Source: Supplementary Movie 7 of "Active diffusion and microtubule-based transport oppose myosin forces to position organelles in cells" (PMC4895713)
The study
The authors use live imaging and mathematical modelling to ask how peroxisomes and lipid droplets are positioned and moved in the elongated hyphal cells of the fungus Ustilago maydis, with a comparison in mammalian COS-7 cells.

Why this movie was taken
It follows individual peroxisomes at high magnification. The strain listed is AB33GSKL, an otherwise unmodified control background expressing GFP-SKL, which labels peroxisomes; no drug treatment is mentioned. Upper panel: GFP-SKL signal, white on black, with coloured circles around individual spots. The circles are overlays, apparently to follow particular peroxisomes; their colours are not explained and are not fluorescence. Lower panel: contrast-inverted, enlarged view (signal dark), apparently of part of the upper field. The clock runs from 00.000 to 07.041, read as seconds, over 100 frames (about 0.07 s apart). Scale bars 1 (upper) and 0.5 (lower), presumably µm. The cell outline and the direction of the hyphal tip are not marked.

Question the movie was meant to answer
How do individual peroxisomes move, and how do they behave relative to their neighbours, over several seconds?

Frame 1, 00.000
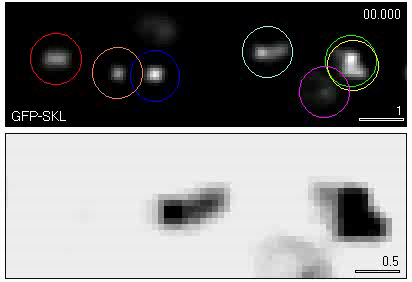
The system is the peroxisome population in one stretch of a *Ustilago maydis* hyphal cell, a long tube in which organelles must be spread out without piling up at one end. GFP-SKL carries a peroxisomal targeting signal that the import receptor Pex5 recognises, so each spot reports matrix inside an import-competent peroxisome. Other work in this fungus finds that only about 5% of peroxisomes make fast directed runs, hitchhiking briefly on early endosomes that kinesin-3 and dynein move along microtubules. The rest jitter, and this too needs energy: endosome traffic stirs the crowded cytoplasm (active diffusion), while a slow myosin-5-dependent drift pushes peroxisomes toward the tip (PMC5176036). With no drug reported, following individual peroxisomes closely can help separate jitter, directed runs and any coupling between neighbours.

At the start, the peroxisomes lie scattered along about 9 µm of the field, some alone and two compact ones roughly 0.8 µm apart. One signal is elongated, with a bright end and a dimmer extension; it could be a single tubular peroxisome or two lying together. Another bright, irregular body carries two tracking circles, so it is probably two peroxisomes too close to resolve. The faint signals probably sit deeper or shallower than the focal plane. Whether close neighbours are tethered or merely passing cannot be judged until they move.

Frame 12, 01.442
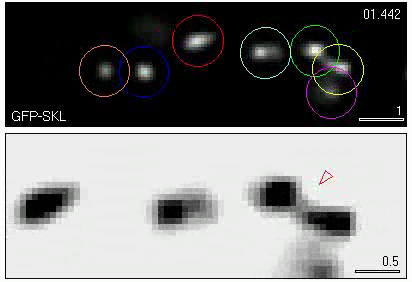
One peroxisome makes a directed run while most others only jitter. No frames cover the first 0.80 s, over which the peroxisome at the far end advances about 0.25 µm. From then on it is already running: it covers roughly 2.9 µm between 0.80 and 1.44 s, at an average of nearly 5 µm/s, passing the compact pair. This persistence suggests motor-driven transport on a microtubule, perhaps by endosome hitchhiking, but the speed is about three times the 1.5 µm/s mean reported for early endosomes in this strain (PMC3879195), so the carrier remains unidentified. Each member of the compact pair shifts about 0.25 µm the opposite way as the runner comes up and passes; it does not carry them along. Local stirring of the cytoplasm by the traffic, or an unseen cargo moving the other way, could cause such a displacement.

The irregular body extends and withdraws a dim protrusion, then resolves into two lobes as one moves about 0.8 µm toward the approaching runner. A thin GFP-SKL bridge still links them at the arrowhead. It could be a stretched matrix-filled tubule, perhaps before fission, or two touching peroxisomes blurred together. The earlier two-organelle reading therefore remains unproven.

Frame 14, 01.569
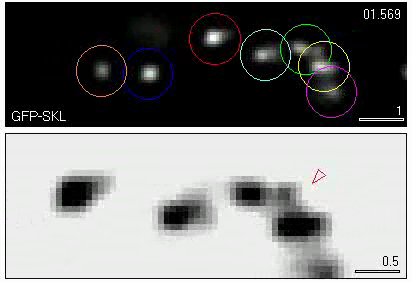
The two-lobed peroxisomal structure moves together toward the runner, which strengthens the case for a physical link. The leading lobe shifts about 0.3 µm and the trailing lobe about 0.4 µm, with most of the trailing lobe's advance in the second 0.06 s step. Because the faint signal beside them stays put, bulk cytoplasmic flow is an unlikely cause. The thin bridge is replaced by a dim, thicker segment behind the leading lobe, which loses brightness. GFP-SKL matrix may be spreading through a continuous tubule pulled at its front, although a third peroxisome or two touching ones could look similar. Fission is not visible.

The runner continues its run but brakes, from roughly 4–5 µm/s to about 1–2 µm/s in the second step, and looks more compact. Its motor or carrier may be pausing, but one slow step cannot show this. The compact pair moves apart by about 0.2 µm, so any tether between them is not rigid.

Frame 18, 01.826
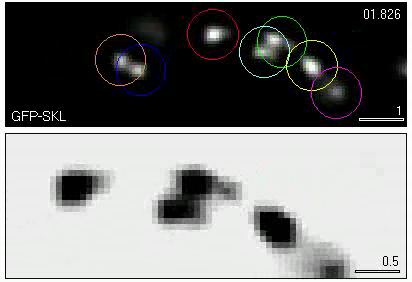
The link between the two lobes gives way, leaving two separately moving peroxisomal bodies. The leading lobe keeps moving in the same direction, about 0.6 µm at roughly 2.4 µm/s, while the trailing lobe follows only about 0.3 µm. The GFP-SKL bridge thins and lengthens until 1.76 s and is gone by 1.83 s. The leading body then keeps a tapering tail, and the trailing one looks rounder and brighter. This fits a motor or carrier stretching a matrix-filled tubule until it parts, perhaps by fission, which in other cells uses a dynamin-like protein. A peroxisome whose own tail peeled off a neighbour would look much the same.

The former runner has stopped, and the leading body now overlaps the peroxisome ahead, whether in contact or in passing; fusion is not shown. The compact pair converges from about 1.05 to 0.4 µm, each member moving toward the other. Opposed movements argue against bulk flow, but not yet for attraction between them.

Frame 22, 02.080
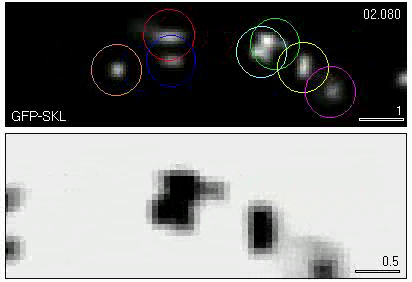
The former runner reverses, and one member of the compact pair sets off toward it, so two peroxisomes now travel in opposite directions through the same stretch of hypha. The reversed runner picks up speed, covering about 1 µm back the way it came. The pair member moves about 0.8 µm, mostly in the last two steps, and the two end abreast, about 0.5 µm apart across the cell. Opposite motion this close argues against bulk flow and suggests separate microtubule tracks or opposed motors, probably kinesin-3 and dynein. The final step implies 8–9 µm/s, well above known endosome speeds here. Both organelles look dimmer and drawn out along their paths, partly perhaps from motion blur.

The pair's other member shifts only 0.25 µm, so their gap widens from 0.4 to about 1.2 µm: the earlier convergence was transient, with no sign of lasting attachment.

The overlapping peroxisomes draw slightly closer and drift together, the dim tail persisting. This suggests contact but not fusion. The former trailing lobe pivots to lie across the cell, jittering without a run.

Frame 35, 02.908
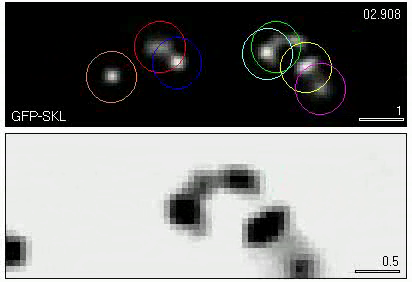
The leading peroxisome stretches back toward the partner it parted from, touches or nearly touches it for about 0.6 s, then separates again. By 2.14 s its dim tail has lengthened and a faint GFP-SKL link at the arrowhead joins it to the former trailing lobe. The link fills further until about 2.5 s, is still clear at 2.72 s, weakens by 2.78 s and is gone at 2.84 s, so it is lost within about 0.1 s. Meanwhile signal fades from the upper overlapping body and gathers at the tail's end, leaving a bead about 0.7 µm from the rounder body, joined by a dim neck. Matrix is probably redistributing along a tubule pulled at its tip, though one peroxisome sliding off another would look similar. The earlier separation at 1.83 s may therefore have left a tether too thin to see, or this is renewed contact blurred together; fission remains unproven.

The two crossing peroxisomes continue past each other at roughly 3–5 µm/s, as if on separate tracks. Both stop by about 2.3 s, then drift back to about 0.5 µm apart: short runs give way to jitter.

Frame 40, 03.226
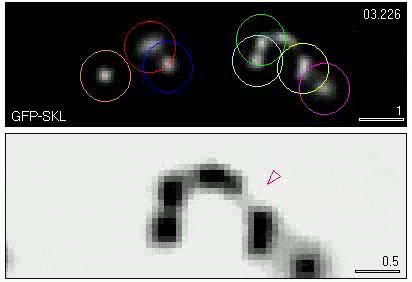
The overlapping pair comes apart again, and the whole group now looks like peroxisomes strung along a curved chain. The rounder body grows a dim extension across the cell from about 3.04 to 3.16 s. In the next step GFP-SKL concentrates at its end, leaving two beads about 0.4 µm apart that are still bridged. This favours two peroxisomes that were overlapping without fusing, although matrix moving along one constricting tubule could produce the same beads.

The leading peroxisome's tail end dims, stretches back toward its former partner and rejoins it by 2.97 s. The link then flickers: it fades almost to background at 3.10 s and is back, still faint, by 3.23 s. Repeated brief contacts, or a thin membrane tether that carries GFP-SKL matrix only some of the time, could explain this; at this resolution the two cannot be told apart. The partner turns to lie across the cell with little travel, perhaps constrained by the link.

The two peroxisomes that had crossed stay about 0.6 µm apart. They drift together about 0.2 µm, and their solitary neighbour drifts the same way. Slow cytoplasmic or cytoskeletal movement could carry all three.

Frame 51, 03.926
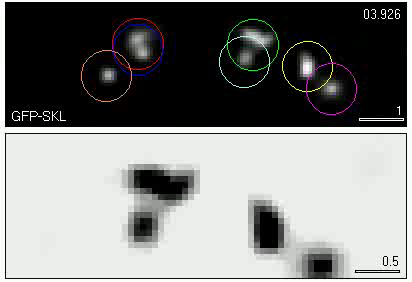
The tether linking the leading group to its former partner lets go, and the extension that carried it draws back toward its own body. The GFP-SKL bridge is faint but steady to 3.35 s, falls nearly to background in the next step at 3.42 s and is absent from 3.55 s on. The extension's end then withdraws about 0.4 µm over 0.4 s while its signal gathers in the adjoining bead. The former partner hardly moves, leaving a gap of about 0.6 µm. This fits a tubule retracting once its end is freed, but a separate peroxisome sliding over its neighbour would look similar. The merged body is elongated again by 3.93 s, so fusion is not shown. The lower bead remains joined by a dim neck, and the two drift together, perhaps still linked.

The two peroxisomes that had crossed separate to about 0.75 µm at 3.48 s, then converge and overlap by 3.80 s. Two lobes remain, suggesting contact without fusion. Their solitary neighbour hardly moves, so shared drift does not explain this approach.

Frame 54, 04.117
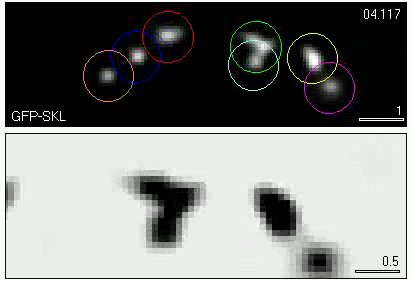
One of the two overlapping peroxisomes leaves in a short directed run toward the leading group, which shows that their contact was transient and supports the earlier reading of no fusion. It covers about 0.65 µm, at roughly 4–5 µm/s in the first two steps before slowing. Its partner slips back only about 0.15 µm, and their solitary neighbour barely moves, so flow is unlikely to drive the run. A motor or moving carrier probably picked up just one organelle. The three now lie about 0.8 µm apart in a line, but one moment does not show that this spacing is maintained.

In the leading group, the lower bead moves about 0.25 µm and draws slightly closer to the body above, while the neck between them fills with signal. GFP-SKL matrix may be flowing back through a persistent tubule, or two touching peroxisomes may be overlapping more.

The former partner tilts and shifts about 0.2 µm without closing the gap, so its tether has not visibly re-formed.

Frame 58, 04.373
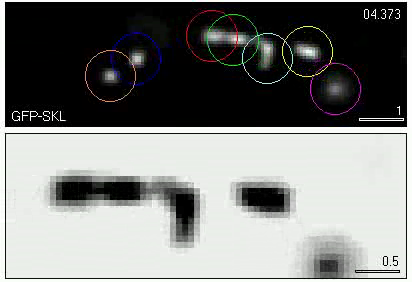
The outgoing peroxisome resumes its run, so its slowing by 4.12 s was only a brief lull. It covers about 1 µm in 0.26 s, at about 2 µm/s in the first step and then 4–4.5 µm/s, while the two peroxisomes it left behind barely move. This again favours a motor or moving carrier over flow, and the even spacing of those three is not maintained.

The leading group reorganises as it arrives. The upper body's side facing the runner tapers by 4.24 s, and a barely detectable GFP-SKL link spans the gap at 4.31 s. In the next step its bead jumps about 0.25 µm and meets the runner, leaving only a dim bridge to the lower body. A thin extension may have caught the runner and been drawn to it, or blur and an independent pull could look similar. The two lobes remain distinct, so fusion is not shown.

The lower body shifts about 0.2 µm the opposite way, so opposed forces may be stretching the bridge. The former partner turns to lie along the cell, still unconnected.

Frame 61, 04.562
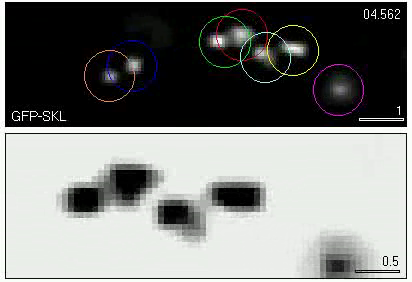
The runner and the bead it met overlap and then come apart, so their contact lasted less than about 0.2 s and again shows no fusion. Their signals combine into one bright body by 4.44 s, as expected if two peroxisomes stack, and two lobes about 0.5 µm apart reappear by 4.56 s. The tracking circles imply that they have swapped places, the runner continuing about 0.6 µm (roughly 3 µm/s) while the bead moves about 0.4 µm the opposite way. That would suggest separate tracks or opposed motors, but a rebound without crossing cannot be excluded. A dim signal still joins them, either a tether or blur.

The bead's GFP-SKL bridge to the lower body fades and is gone by 4.56 s, as if the stretched link released. The lower body tilts, trailing a dim tail toward its former partner, which advances about 0.3 µm until faint signal spans the gap. This could be renewed contact or a re-forming tether. The dim solitary peroxisome beyond barely moves, so bulk flow is unlikely to drive this approach.

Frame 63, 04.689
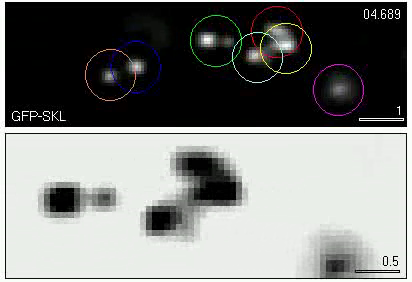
The runner continues past the lower body and reaches the former partner, so meeting the bead interrupted its journey without ending it. It covers about 0.8 µm, at roughly 5 µm/s and then 7 µm/s, while the bead withdraws about 0.25 µm the other way. The solitary peroxisome beyond stays put, which again favours separate motors or carriers over flow.

The link between runner and bead gives way unevenly. By 4.63 s a small, dim GFP-SKL spot lies between them, still faintly joined to the runner. By 4.69 s it follows the bead at a steady distance of about 0.45 µm, connected by a thin neck. It could be matrix left in a stretched tubule that broke on the runner's side, or a separate small peroxisome previously hidden by overlap.

The former partner shifts about 0.2 µm toward the arriving runner, and they form one curved shape with two lobes: contact or overlap, not demonstrated fusion. Its faint link to the lower body persists as both move back similarly, which modestly strengthens the case for a tether.

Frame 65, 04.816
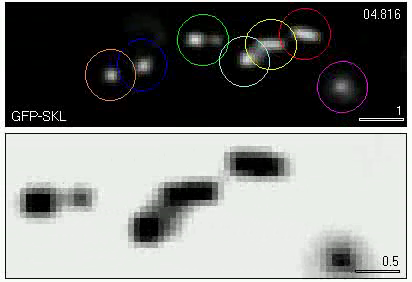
The runner passes the former partner and keeps going, so this contact too was brief and gives no sign of fusion. It covers about 0.65 µm at a fairly steady 5 µm/s, while the partner slips about 0.3 µm the opposite way, mostly in the second step. The two peroxisomes blend at 4.75 s but keep their separate positions across the cell, which favours passing on parallel tracks over a rebound. Only a trace of signal remains between them at 4.82 s, too faint to separate a tether from blur.

The former partner elongates along the cell, and its GFP-SKL link to the lower body narrows, then thickens as they draw slightly closer. The lower body retreats with it, so a tether or shared carrier is plausible; overlap could also fill the gap.

The bead retreats about 0.25 µm with its small satellite still about 0.5 µm behind, strengthening the case for a physical connection. The remaining peroxisomes only jitter.

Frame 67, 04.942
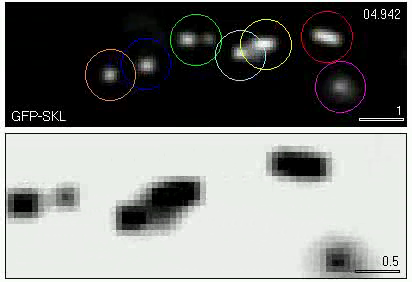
The runner breaks clear of the former partner but slows, covering about 0.3 µm at nearly 5 µm/s and then 0.17 µm at roughly 3 µm/s. The faint trace behind it is gone by 4.88 s, so no link is detectable, although a tether holding little GFP-SKL matrix would be missed. The runner stays elongated as it slows, so motion blur alone is unlikely to explain its shape. The dim solitary peroxisome it approaches does not respond.

The bead, lower body and former partner all slip about 0.15–0.2 µm the opposite way. The outlying peroxisomes only jitter, which argues against bulk flow; recoil of a shared microtubule or a common drag is possible but a guess.

The lower body swings closer to the former partner, mostly in the first step. Their junction stays filled as the partner turns compact and brighter, consistent with GFP-SKL matrix in a shortening tubule or simple overlap; two lobes remain, so fusion is not shown. The bead and satellite keep their spacing of nearly 0.5 µm, supporting a physical link.

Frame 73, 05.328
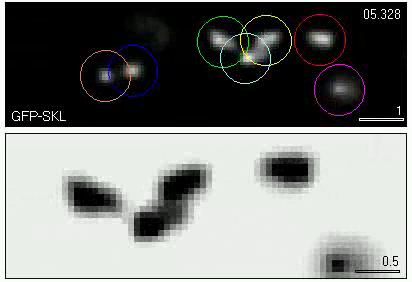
The bead now reverses and draws in its satellite while closing on the lower body. It barely moves until 5.01 s, then covers about 0.7 µm by 5.20 s, fastest at roughly 5 µm/s, and slows. The satellite advances less, so their 0.5 µm gap shrinks and they become one tapered body. This strengthens the case for a matrix-filled tubule shortening, its tip perhaps held or pulled, although a bead sliding over a separate small peroxisome would look similar. From 5.20 s a barely detectable GFP-SKL trace spans the gap to the lower body: possible renewed contact, or blur.

The lower body shifts about 0.2 µm the same way and swings with the former partner to lie more across the cell. Their bridge persists but dims, so they have not visibly fused.

The runner's journey has ended: it pivots across the cell and back, then slips about 0.15 µm in reverse. Meanwhile, the nearer of the two outlying peroxisomes drifts about 0.3 µm toward its neighbour, opposite to the bead, so uniform flow cannot explain both.

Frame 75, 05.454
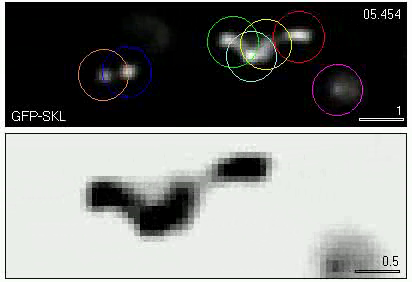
The runner reverses into a new directed run, returning toward the peroxisomes it had just passed. It first tapers on the side facing them, then covers about 0.2 and 0.3 µm in successive steps, speeding up from roughly 3 to 5 µm/s. A motor of opposite polarity, or a reversing carrier, may have taken over. By 5.45 s a faint GFP-SKL trace joins it to the former partner. A thin extension making contact, or being reeled in, could explain this, but so could blur between close neighbours.

The bead stretches toward the lower body, and their earlier faint trace becomes a solid bridge by 5.39 s. Its far end then follows, advancing about 0.2 µm in all, which fits a tubule that contacts and shortens. The lower body and former partner pack into one curved shape as the latter's outer end dims: GFP-SKL may be redistributing, but overlap is equally plausible and fusion is not shown.

Runner and bead converge from opposite sides while the other peroxisomes barely move, which argues against bulk flow.

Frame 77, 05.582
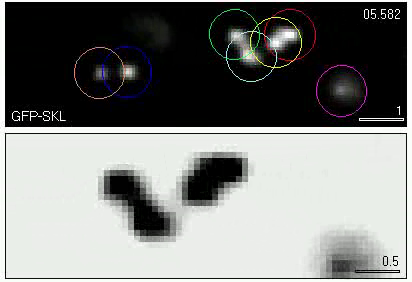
The former partner changes neighbours, leaving the lower body and joining the runner. It moves about 0.1 µm toward the runner in each step while the lower body stays almost in place. Their solid junction thins to a dim GFP-SKL bridge by 5.52 s and is barely a trace at 5.58 s. This fits a tether or tubule stretched until it releases, though overlapping peroxisomes sliding apart would look the same. It does show that packing into one curved shape was not lasting fusion.

The runner slows from about 2.5 to under 1 µm/s as its faint link to the former partner fills with signal. Contact may be braking it, or each may be pulling on the other through a shortening extension. Two lobes remain, so fusion is again not shown.

The bead swings about 0.15 µm across the cell around its junction with the lower body, which stays filled, so this pair may be linked. The outlying pair separates by less than 0.1 µm, within its usual jitter.

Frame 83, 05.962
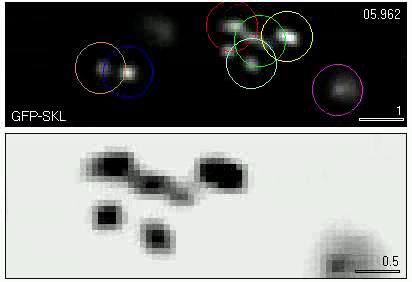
A small GFP-SKL body parts from the lower peroxisome, either by fission or because two superposed peroxisomes separate. It extends sideways by 5.71 s, the extension brightens at its tip by 5.83 s, and at 5.90 s the tip stands about 0.65 µm away with at most a trace between them, none by 5.96 s. The parent keeps roughly half of its former signal and the new body holds much of the rest, as expected if matrix had been divided. The new body is about one and a half to two times as bright as the bead's earlier satellite, so it is probably not that satellite reappearing. No division machinery is labelled, and uneven focus makes the brightness comparison approximate.

The runner meanwhile overlaps the former partner for one frame, then passes it, so contact slowed it without capturing it. It covers about 1.2 µm in 0.3 s, bending toward the bead, overlapping it by 5.83 s and stopping beyond it. The tracking circles imply that bead and runner swap sides, the bead moving about 0.5 µm the opposite way. A dim, beaded strand still joins them, perhaps a drawn-out tubule or closely spaced peroxisomes. The bead's bridge to the lower body has gone. Outlying peroxisomes merely jitter, which argues against bulk flow.

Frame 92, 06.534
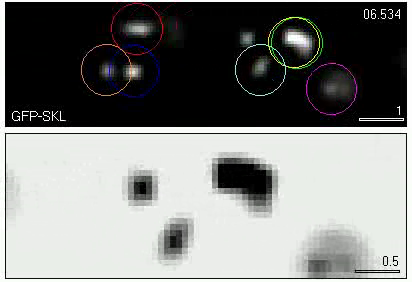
The runner starts a new long run away from the group, and the small body touching it is left behind. It creeps only about 0.35 µm until 6.22 s, then covers about 1.8 µm in 0.32 s (roughly 4–7 µm/s), drawing abreast of the outlying pair, which stays put. This again suggests motor-driven transport of one organelle rather than flow.

The strand joining runner and bead has parted by 6.03 s, the bead now linked to the former partner instead. In the same step the small body contacts the runner, joined by a GFP-SKL bridge that later narrows. As the runner leaves, the small body shifts about 0.3 µm the opposite way and is faintly linked to the bead from 6.28 to about 6.41 s; by 6.47 s it stands alone. Recoil of a stretched tether could explain this, as could independent pulling. The small body stays apart from the lower peroxisome it came from, so within half a second it has touched two other neighbours without being kept by either.

Bead and former partner merge into one bright, curved body by 6.28 s, with no sign that its signal falls below that of the two beforehand. Overlap would suffice; fusion is not shown.

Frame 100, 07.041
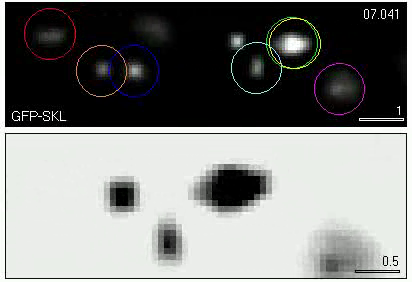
The runner escapes the group altogether, ending the movie as the peroxisome in fastest directed transport while its neighbours mostly jitter. It covers about 2 µm in 0.5 s at a fairly steady 3–4.5 µm/s and passes the outlying pair, whose gap only widens from about 0.55 to 0.75 µm. Its dimming probably means it is leaving focus. A faint, out-of-focus peroxisome, very dim just after the runner has passed it, moves about 0.4 µm in the runner's direction and brightens again by 6.79 s. That brings it back to about where it lay before the pass, so it was more likely nudged aside and out of focus, then relaxed, than carried along.

In the packed bead–partner body, a dim lobe slides about 0.7 µm from one end to the other. This fits two unfused peroxisomes slipping past each other, although a swinging extension of one body would look similar.

The small body drifts about 0.25 µm after the runner, with no visible link to any neighbour, while the lower body turns across the cell. It now behaves as a separate peroxisome; whether it arose by fission or by two peroxisomes coming apart is unresolved.

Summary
In this hypha, peroxisomes combine local jitter with occasional long runs. Other work attributes the runs to brief hitchhiking on motor-driven early endosomes, and much of the jitter to cytoplasm stirred by the same endosome traffic; together they mix the population and oppose its drift toward the tip (PMC5176036). Here, GFP-SKL shows most peroxisomes jittering while one runner makes repeated fast excursions. It travelled about 3 µm by 1.44 s, reversed by 2.08 s, paused beside a neighbour, then ran outward from about 4 to 5 s. After another reversal near 5.4 s, it returned past the group and was leaving focus by 7.04 s. Nearby peroxisomes moving oppositely or staying put argue against bulk flow, though not against local stirring.

Around the runner, peroxisomes met, overlapped and parted. Two that shared one bright body at the start stretched a bridge until 1.76 s, separated, were linked again from 2.14 to 2.78 s and then intermittently until 3.4 s, and packed together by 6.28 s. Thin bridges formed and vanished repeatedly, as tubules or tethers might, although blur and overlap could mimic them. Neither fusion nor fission was established.

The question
Partly answered. Individual peroxisomes switch between jitter and runs, most often at 2–5 µm/s, and the runner changes direction within seconds (runs at 1.44, 2.08, 4.37, 5.45 and 6.53 s). Neighbours behave largely independently: the runner meets several without lasting capture (4.56–4.82 s), and the outlying pair stays behind as it departs (6.53–7.04 s). Some associations last longer, with a bridge held for about 0.6 s suggesting tethering (2.14–2.78 s), so independence is incomplete. Crossing identities rest partly on the tracking circles. Without labelled membranes, microtubules, endosomes or motors, the movie cannot identify what drives movement or whether bridges are physical. One short field cannot explain population-wide spacing.

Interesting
1. The runner reached about 6 µm from its start, then returned to within about 0.5 µm of it, meeting several peroxisomes on the way. Shuttling could mix peroxisomes and bring them into contact without net displacement. The excursion is fairly certain, a preferred return site is not. Longer tracking with kinesin-3 or dynein temperature-sensitive mutants would test this.

2. The runner repeatedly reached about 5 µm/s, against a mean of 1.46 µm/s for early endosomes in the AB33 parent strain (PMC3879195). Tracked runs in the same study's overview movie cover ground at roughly 2–4.5 µm/s, so fast runs may not be peculiar to this organelle. Elastic recoil or sliding could add to motor transport, or short fast bursts may be averaged out over long runs. I am fairly sure of the measurement, unsure of its cause. Calibrated imaging with Rab5a-labelled endosomes, with and without benomyl, would separate these.

3. A small body without a tracking circle parted from the lower peroxisome near 5.9 s and remained separate at 7.04 s. The lower peroxisome was left with about half its signal, and the new body was brighter than the bead's earlier satellite, so I favour fission or two superposed peroxisomes coming apart over the satellite reappearing. Two-colour matrix and membrane imaging, photoactivated matrix and a dynamin-like protein mutant would test this, and whether bridges share matrix.

